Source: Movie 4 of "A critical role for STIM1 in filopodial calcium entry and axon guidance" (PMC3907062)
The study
The authors culture spinal neurons from Xenopus embryos and ask whether store-operated calcium entry, and the proteins STIM1 and TRPC1, have any part in calcium signalling and guidance of the growth cone, the motile tip of a growing axon.

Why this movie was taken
It is the untreated condition, with no added guidance cue, store-depleting drug or STIM1/TRPC1 manipulation described. A living growth cone with its filopodia is filmed in Modified Ringer solution containing 1 mM calcium. The neuron expresses Lck-GCaMP3, a membrane-tethered calcium sensor used to follow calcium entry through the plasma membrane. Fluorescence is pseudocoloured: black is lowest and white is highest. For such filopodial imaging, neurons were grown on poly-D-lysine and laminin and viewed by fluorescence microscopy with a 60X objective. Single panel. Images were captured every 200 ms over about 7 min; the printed clock runs from 0.0 to 418.6 sec, and the file seems to hold only part of the captured frames. No scale bar is visible in the frames checked.

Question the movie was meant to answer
In an unstimulated growth cone, does the calcium signal change over time, and if so, where and with what timing?

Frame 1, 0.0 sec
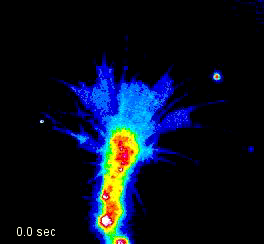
A living axon from a *Xenopus* spinal neuron ends here in a growth cone, the motile tip that steers it. The axon shaft leads into a thick, organelle-rich central domain, then a thin actin-based fan of lamellipodial veils edged with filopodia that probe the laminin surface. Calcium normally enters through plasma membrane channels and is released from the endoplasmic reticulum. When those stores empty, STIM1 can sense the loss and open entry channels, with TRPC1 a candidate partner. In other work on these neurons, brief filopodial calcium transients influence turning and outgrowth. With no cue or drug added, this recording asks what calcium activity the growth cone generates by itself.

The growth cone is broadly spread, with several veils and long filopodia on both sides and ahead, as expected of an exploring tip. Lck-GCaMP3 is strongest in the shaft and central domain and weak in the veils and filopodia. That gradient need not mean high central calcium: the single-wavelength signal also rises with cell thickness and the amount of sensor-bearing membrane. The intense spots in the shaft are probably sensor-rich vesicles or autofluorescent yolk granules. No filopodium stands out as strongly active, so this frame serves as a reference; only changes over time can reveal calcium transients.

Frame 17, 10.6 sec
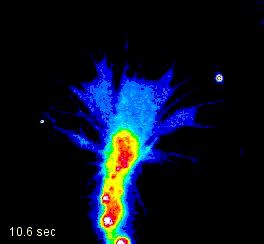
The growth cone stays at its calcium baseline while its actin-rich edge keeps remodelling. Lck-GCaMP3 holds nearly the same gradient, strong in the central domain and weak in veils and filopodia, with no rise beyond frame-to-frame flicker. A sustained, cone-wide transient would be obvious here, so none occurs in these ten seconds. A brief filopodial transient could still be missed: in other work these can last only a fraction of a second, and the file skips captured frames.

The periphery meanwhile moves. A veil on one flank pushes slightly outward between two supporting filopodia, mostly by about 5 sec, then holds. This probably reflects actin polymerization outpacing retrograde flow there. On the opposite flank, a long filopodium loses signal along its outer part after about 5 sec, through withdrawal, thinning or lifting out of focus. The intense shaft granules shift only slightly. Such small edge movements evidently need no detectable cone-wide calcium rise.

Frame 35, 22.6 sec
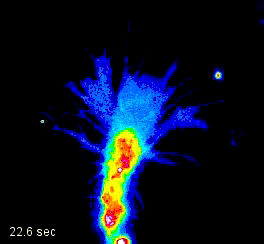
The growth cone still generates no detectable calcium transient, yet its actin-rich edge keeps exploring. Lck-GCaMP3 varies only within flicker across the central domain and veils, and no filopodium shows a clear rise and fall.

Edge behaviour is local. The front veil creeps forward slightly, and beside it the pointed tip of the neighbouring veil broadens by about 16–19 sec as membrane spreads around its filopodial ribs, probably driven by branched actin assembly. On the opposite flank, the veil that had advanced earlier becomes notched: membrane draws back between its two ribs while the rear rib thickens and its broad part reaches farther out. Retrograde flow probably now exceeds assembly in that notch, though the cause is not visible.

In the shaft, one intense granule fades progressively between about 11 and 19 sec, while a smaller one nearer the central domain brightens. These separate changes fit organelles shifting position or focus better than a shared calcium signal.

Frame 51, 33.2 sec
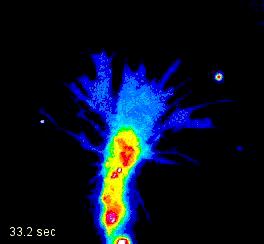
The growth cone now produces its first clear spontaneous calcium transient, confined to one branched filopodium on the flank. Lck-GCaMP3 is at baseline there at 22.6 sec, rises at the branch point at 24.0 sec, and by 25.2 sec has spread strongly along both branches and down the stalk almost to the veil. It is much dimmer by 26.6 sec and back near baseline by 28.0 sec. The filopodium keeps its shape and position, so a change in sensor brightness explains this better than thickening or a focus shift. The neighbouring veil and central domain do not respond.

Plasma membrane channels probably opened briefly near the branch point, where the signal starts and stays strongest: in so small a volume, a little entry raises calcium sharply, it diffuses along the shaft within about a second, and pumps clear it within a few more. Which channel opened cannot be told.

Elsewhere, the front veil draws back between emerging spikes and the opposite flank's rear rib extends farther, without matching calcium rises. The active filopodium shows no obvious protrusion or collapse afterward.

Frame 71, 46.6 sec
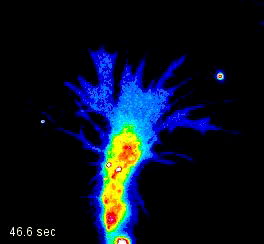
The growth cone returns to quiet: no filopodium repeats the earlier transient, and Lck-GCaMP3 in the veils stays within flicker. Spontaneous activity so far is therefore sparse, although brief events could fall between the stored frames.

The edge shifts from broad veil toward discrete protrusions. The front veil recedes between its two spikes, which become slimmer and more distinct, as expected if retrograde flow outpaces branched actin assembly while bundled actin holds the spikes out. The neighbouring veil instead fans out at its tip, and the opposite flank's blunt rear rib tapers and sends a fine filopodium farther outward, with no matching calcium rise.

By about 45 sec, stronger signal from the central domain extends as a short tongue into the veil base. Thicker, organelle-bearing cytoplasm probably pushes forward there, though a small local calcium rise is possible. A compact bright spot appears at the shaft margin between 45.2 and 46.6 sec, more likely a vesicle or granule moving into focus than calcium entry; a rapid decay would reopen that question.

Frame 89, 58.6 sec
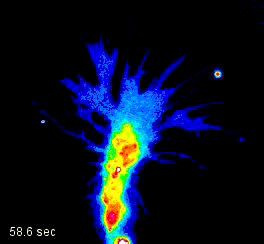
The growth cone probably fires a second, very brief filopodial calcium signal, in an outer branch of the long filopodium on the flank that was active earlier. Lck-GCaMP3 flashes as a small spot at 53.2 sec, absent one stored frame before and almost gone one frame after. In that frame a faint line links the spot back to the filopodium, so it most likely marks a thin branch otherwise too dim to see. Brief calcium entry fits a flash lasting under about 3 sec, although the branch dipping into focus cannot be excluded. The veils stay within flicker.

The bright spot at the shaft margin is still intense at 48.0 sec, much dimmer by 50.6 sec and gone by 53.2 sec. Its compact outline, with no spread into surrounding cytoplasm, favours a vesicle leaving focus over local calcium entry. The central-domain tongue instead persists and strengthens, which fits thicker, organelle-bearing cytoplasm advancing better than a transient.

At the edge, the forked flank veil narrows at its neck, its tip splits more deeply and a fine filopodium grows ahead. One front spike also lengthens, probably by actin assembly at its tip, without a detectable calcium rise.

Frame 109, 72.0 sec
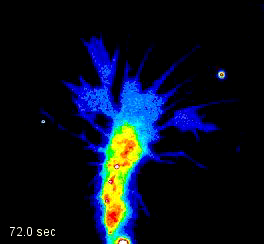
The growth cone gives one more very brief flash in a distal branch of the long flank filopodium while it extends other filopodia. Lck-GCaMP3 lights a short streak there at 66.6 sec, absent one stored frame earlier and nearly gone by 68.0 sec, farther out than the spot at 53.2 sec. A second flash in this outer region makes brief calcium entry into a thin branch more likely, though a focus change remains possible. The veils stay within flicker.

The spike at the front shoulder lengthens gradually and becomes slimmer, and the thin upper branch of the flank filopodium also reaches farther out. Actin assembly at their tips probably outpaces retrograde flow. Between these extensions the front veil's shoulder recedes slightly, while the flank veil broadens around its branch point. The long filopodium itself breaks into faint segments by 72.0 sec, through thinning, withdrawal or loss of focus.

In the shaft, a granule sharpens by 61.2 sec and drifts back toward the cell body, while its neighbour edges forward. Opposite movements suggest organelle transport, probably along microtubules, rather than calcium signals. The central-domain tongue becomes broader but hardly advances, consistent with spreading cytoplasm.

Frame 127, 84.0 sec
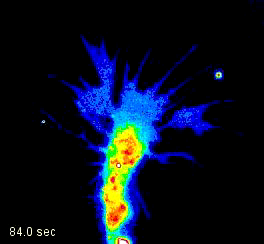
The growth cone still produces no clear calcium transient, now about 56 seconds after the branch-point event. Lck-GCaMP3 stays within flicker in the veils and filopodia, while the edge trades broad membrane for ribs and spikes in some places and fills in elsewhere.

The pointed veil beside the front veil loses its blunt tip from about 80 sec, leaving two prongs with a notch between them. Retrograde flow probably draws membrane back while actin bundles hold the prongs. The front veil's crown narrows similarly, yet a neighbouring shoulder filopodium becomes traceable farther out. On the opposite flank, membrane partly closes the gap between the veil and its lower rib, probably through local actin assembly.

The long filopodium there is still traceable to its outer end, so its earlier broken signal probably reflected thinness or focus rather than withdrawal. In the shaft, two small granules dim and a separate spot brightens near the opposite margin after 80 sec; this again fits organelles moving or changing focus.

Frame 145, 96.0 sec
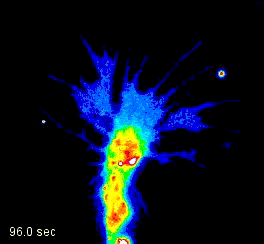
The growth cone still fires no clear filopodial or cone-wide calcium transient, but one spot at the rear margin of the central domain brightens strongly. Lck-GCaMP3 rises faintly there at 88.0 sec, weakens by 90.6 sec, then intensifies from 92.0 sec into an elongated, near-saturated patch by 96.0 sec. Because the patch stays compact and the veils do not respond, a sensor-rich vesicle or cluster entering focus is more likely than calcium entry, although local calcium release cannot be excluded. A shaft granule nearer the cell body brightens and then fades on a different schedule, which also favours organelle movement.

At the edge, membrane sinks further between the prongs of the pointed veil, and the forked flank veil thins as its outer lower lobe draws back, probably by retrograde flow. On the opposite flank, membrane largely closes the remaining gap beside the lower rib. The filopodium below the forked veil thickens and forks near its tip, probably as new actin bundles form, with no matching transient.

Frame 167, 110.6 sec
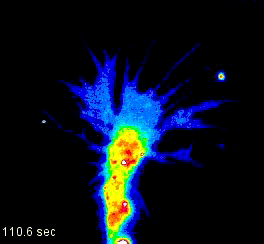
The growth cone still generates no clear filopodial or cone-wide calcium transient, now more than 80 seconds after the branch-point event, while organelles continue to shift in its central domain and shaft. The patch at the rear of the central domain stays intense at 98.6 sec, shrinks by 101.2 sec and is gone by 104.0 sec, yet the adjacent granule persists and Lck-GCaMP3 in the surrounding cytoplasm hardly changes. That fits a vesicle cluster leaving focus, though local calcium release remains possible. A shaft granule brightens from 101.2 sec and stays bright, another change on its own schedule.

The opposite flank's veil draws its outer lobe inward and its outermost filopodium shortens, probably because retrograde flow exceeds actin assembly there. Meanwhile, the front veil's shoulder spikes reach farther out, and the forked flank veil deepens its notch as its two prongs become more slender. These gains and losses proceed side by side without a matching calcium rise.

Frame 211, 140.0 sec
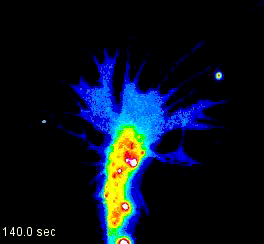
The growth cone flashes again in the distal branch of the long flank filopodium, its only probable calcium signal in this interval. Lck-GCaMP3 lights the outer segment at 121.2 sec, along the same path as the streak at 66.6 sec; it dims by 122.6 sec, brightens once more at 124.0 sec and is gone by 125.2 sec. Repetition at one place favours brief entry there, although focus could contribute. The veils show no cone-wide rise.

On the opposite, active flank, membrane begins to fill in. From about 130 sec the forked veil's neck starts to widen but is still narrow at 140 sec. The filopodium below sends up a side branch that lengthens from about 125 sec and appears to touch the forked veil by 136 sec, with no Lck-GCaMP3 rise at this apparent contact. The front and outer spikes on the other side shorten and the forward lobe narrows, suggesting that retrograde flow outpaces assembly there.

In the central domain, an intense patch appears between 125 and 131 sec, separates into two spots by 136 sec and persists. Clustered, moving vesicles explain this better than a calcium transient, although sustained local calcium elevation cannot be excluded.

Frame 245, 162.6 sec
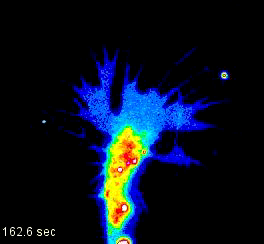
The growth cone shows no clear calcium transient in this interval while it consolidates membrane on its active flank. The forked veil's neck, still narrow at 140 sec, broadens progressively, and by about 158 sec the forked and front veils form a wide connected sheet. Branched actin assembly probably fills the gap between the ribs. Lck-GCaMP3 strengthens gradually in the widening region without a rapid rise and decay, which fits more membrane or thickness there, although a small slow calcium rise is possible.

A fine filopodium becomes visible on the forked veil's upper edge by 162.6 sec and reaches toward a shoulder filopodium. Below, the side branch still appears to bridge to the forked veil, so that apparent contact lasts without a calcium response.

In the central domain, the two intense spots merge by 144 sec, then shrink after about 155 sec while the nearby granule stays bright. This further favours moving vesicles over sustained calcium elevation.

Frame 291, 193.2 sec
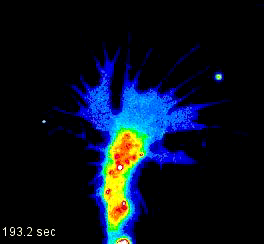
The growth cone still fires no clear calcium transient, about 169 seconds after the branch-point event, as its active flank keeps converting filopodia and gaps into veil. The notch between the forked veil's prongs largely fills by 173 sec, and the vertical filopodium on its upper edge is absorbed into the sheet; a shallow notch remains at the tip.

Below, the side branch spans to the forked veil until about 168 sec, then shortens and is gone by 184 sec, so the apparent contact did not last. Its parent filopodium broadens, and membrane grows across the gap at its base, enclosing a small hole that fills by 193 sec. Branched actin assembly probably drives this. Lck-GCaMP3 rises slightly there and stays up, fitting added membrane better than a transient.

Ahead, several fine filopodia become traceable farther out. In the central domain, the merged spot dims by 173 sec while its neighbouring granule persists, and a shaft granule shrinks by 184 sec, again on separate schedules.

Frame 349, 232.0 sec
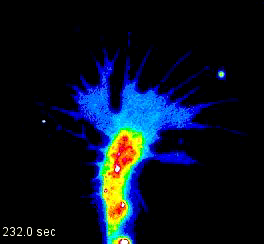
The growth cone still fires no clear calcium transient, and its active flank gives up some of the membrane it had just laid down. The sheet bridging the base of the lower filopodium thins by about 200 sec and is largely gone by 213 sec, reopening the gap and leaving a narrower filopodium base. Retrograde flow probably now exceeds branched actin assembly there. The local Lck-GCaMP3 signal falls away with the membrane, supporting the earlier reading that its rise reflected added membrane rather than calcium.

Meanwhile, the forked veil's blunt tip draws back toward its upper prong, while filopodia from both prongs become traceable farther out. On the opposite flank, the veil spreads outward and a side filopodium grows thicker and longer, without a local calcium rise.

In the central domain, small bright spots cluster beside the persistent granule by about 213 sec, and the granule then elongates while the marginal one fades. Vesicles regrouping probably explain this, although slow local calcium elevation cannot be excluded.

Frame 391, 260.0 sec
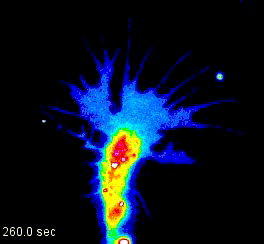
The growth cone now fires a clear local calcium transient in a branched filopodium beside the central domain, on the flank opposite the forked veil. Lck-GCaMP3 is near baseline there at 257.2 sec, jumps at 258.6 sec at the stalk, bend and branch, and has already fallen to less than half that rise by 260.0 sec, still above baseline. The bend is brightest and the outline is preserved, while the nearby veils do not brighten. Brief entry through plasma membrane channels near the bend, with spread along the filopodium, explains so fast a rise and fall better than added membrane or a focus change. Its source, including any STIM1 or TRPC1 role, cannot be told.

Elsewhere, the lower filopodium below the forked veil broadens into a triangular veil from about 241 sec and raises a side spike by 260 sec, probably through branched actin assembly. Front filopodia become traceable farther out, while the forked veil thins slightly. In the central domain, the persistent granule shifts gradually and small spots gather ahead of it, consistent with continuing vesicle movement.

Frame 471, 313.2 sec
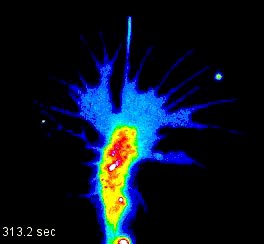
The growth cone now produces its largest calcium event, which fills a veil as well as filopodia. A spot of Lck-GCaMP3 lights a filopodium base on the front veil's shoulder at 294.6 sec and weakens at 296.0 sec. At 297.2 sec the whole shoulder and its filopodia become intense, and the signal widens across the front veil until 301.2 sec. It collapses by 302.6 sec and is near baseline by about 305 sec. Calcium probably enters at the shoulder and spreads outward while pumps clear it: a weak rise reaches the forked veil and the edge of the central domain, but the opposite veil and shaft hardly change. Amplification by store release is possible but not reported here.

The long forward filopodium follows. Its outer half brightens abruptly at 306.6 sec and stays raised, with fluctuations, to 313.2 sec, keeping its path and length, so entry probably recurs near its tip.

Earlier, the flank filopodium active at 258.6 sec rises again at 261.2 sec and is back at baseline by 264.0 sec. Below the forked veil, the lower filopodium loses its side spike and extends a fine tip, while a thicker patch slides back toward its base, as retrograde flow would carry it.

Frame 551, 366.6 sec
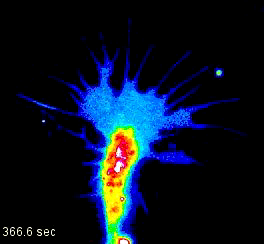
The growth cone keeps firing repeated calcium bursts in the long forward filopodium. Lck-GCaMP3 in its outer half rises again at 316.0 sec, returns near baseline by 320.0 sec, flashes at 325.2 sec, then stays bright from 328.0 to about 332.0 sec before clearing by 333.2 sec. The same segment lights each time with little change in length and no response in the veil, so a distal entry site probably reopens and pumps clear the calcium between bursts.

A second site joins at 329.2 sec: a long, very fine extension of the lower filopodium lights up, brightest in its outer part, then fades through 332.0 sec and is invisible by 333.2 sec. Brief calcium entry probably reveals a filopodium normally too dim to see. By 366.6 sec a flank filopodium opposite the forked veil brightens midway along its length. It had been traceable far out at about 347 sec, before the rise, so calcium did not visibly start its growth.

Membrane progressively fills the notch between the front veils, probably by branched actin assembly. In the central domain, intense spots gather into two clusters from about 340 sec, fitting vesicle accumulation, though slow calcium elevation remains possible.

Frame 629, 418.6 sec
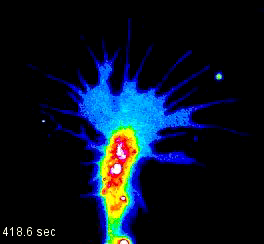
The growth cone ends the recording with two more filopodial transients. In the flank filopodium bright at 366.6 sec, Lck-GCaMP3 peaks at 369.2 sec and is near baseline by 372.0 sec, while the outline still reaches almost as far. Its outer part is then lost from about 384 sec and it remains shorter. In other work, filopodial calcium can alter adhesion and slow outgrowth, but this sequence alone does not show cause, and the tip may have thinned or lifted. At 372.0 sec alone, a side filopodium on the shaft also brightens weakly.

The long branched filopodium lower on that flank then gives a strong transient. It starts in the segment near the branch at 396.0 sec, intensifies and spreads outward by 398.6 sec into both fine outer branches, dims at 400.0 sec and is near baseline by 401.2 sec. The veil beside it does not respond. Calcium probably enters along the inner segment and diffuses toward the tips.

The newly filled groove between the front veils thins again, so that filling was not lasting. The two central-domain clusters persist and the rear one becomes larger and rounder, consistent with continued vesicle accumulation. Channel identity remains unknown.

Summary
The growth cone explores with a thin actin-based edge while organelles move through its thicker central domain. Lck-GCaMP3 reports calcium near the membrane, but its steady gradient, bright centrally and dim peripherally, also reflects thickness and sensor amount. Veils and filopodia mostly extend and withdraw locally without matching calcium rises. A lower veil bridge forms by 193 sec and is largely gone by 213 sec, probably as the balance shifts between actin assembly and retrograde flow. The central domain hardly advances, and no clear turn occurs.

Against this background, brief local transients appear. A branched flank filopodium fires at 24.0–26.6 sec. A distal branch of the long filopodium on the same flank flashes at 53.2, 66.6 and 121.2–124.0 sec, and its inner part fires twice between 258.6 and 262.6 sec. The largest event starts at a filopodium base on the front veil's shoulder at 294.6 sec, fills the shoulder at 297.2 sec, spreads across the front veil by 301.2 sec and collapses by 302.6 sec. The long forward filopodium then bursts repeatedly from 306.6 to 332.0 sec. Other filopodia follow at 329.2, 366.6–370.6 and 396.0–400.0 sec, the last in the long flank filopodium again. Each returns near baseline, probably through pumping and diffusion.

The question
Yes. The signal changes as brief, local, irregular rises, mostly in single filopodia and once in a veil. Rises appear within one stored interval, about 1.3 sec, and most clear within about 2 to 8 sec, although the forward filopodium fluctuates above baseline for about 12 sec. Activity is sparse at first and clusters after 258 sec, with a few sites firing repeatedly. The veil event reaches the edge of the central domain weakly, but no cone-wide transient occurs. Because the file holds roughly one in six or seven captured frames, sub-second kinetics and the shortest events are lost. The faint single-frame flashes could partly be focus changes. One growth cone and a single-wavelength sensor limit generality, and this movie alone cannot identify the channel or any STIM1 or TRPC1 role.

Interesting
1. Filopodial transients usually stay in the filopodium, yet the shoulder event invades a veil. A filopodium base may open onto the veil, so stronger entry there spreads, perhaps amplified by store release. The spread is well supported; its cause is a guess. Full-rate imaging with calcium removal, channel blockers or emptied stores would test it.

2. Two filopodia fire repeatedly: the long flank one at its tip and inner part, and the forward one in its outer half. Clusters of channels may make certain sites prone to reopen. Repetition is well supported; the clusters are not seen. Mapping event sites against labelled channels and adhesions would test it.

3. Most and largest events follow 258 sec. Excitability may drift, or illumination may promote entry. In the study's companion recording of a growth cone with STIM1 inhibited, filmed for the same time, no comparable transients appear, so light alone does not suffice; chance remains plausible. Many growth cones at different light doses would separate these.

4. Bright central clusters enlarge from about 340 sec while the central domain barely advances. A similar cluster grows in that companion recording without filopodial transients, so build-up does not seem to depend on them. Vesicles may accumulate; slow calcium elevation or focus could contribute. Vesicle markers with a calcium-insensitive membrane protein would distinguish these.

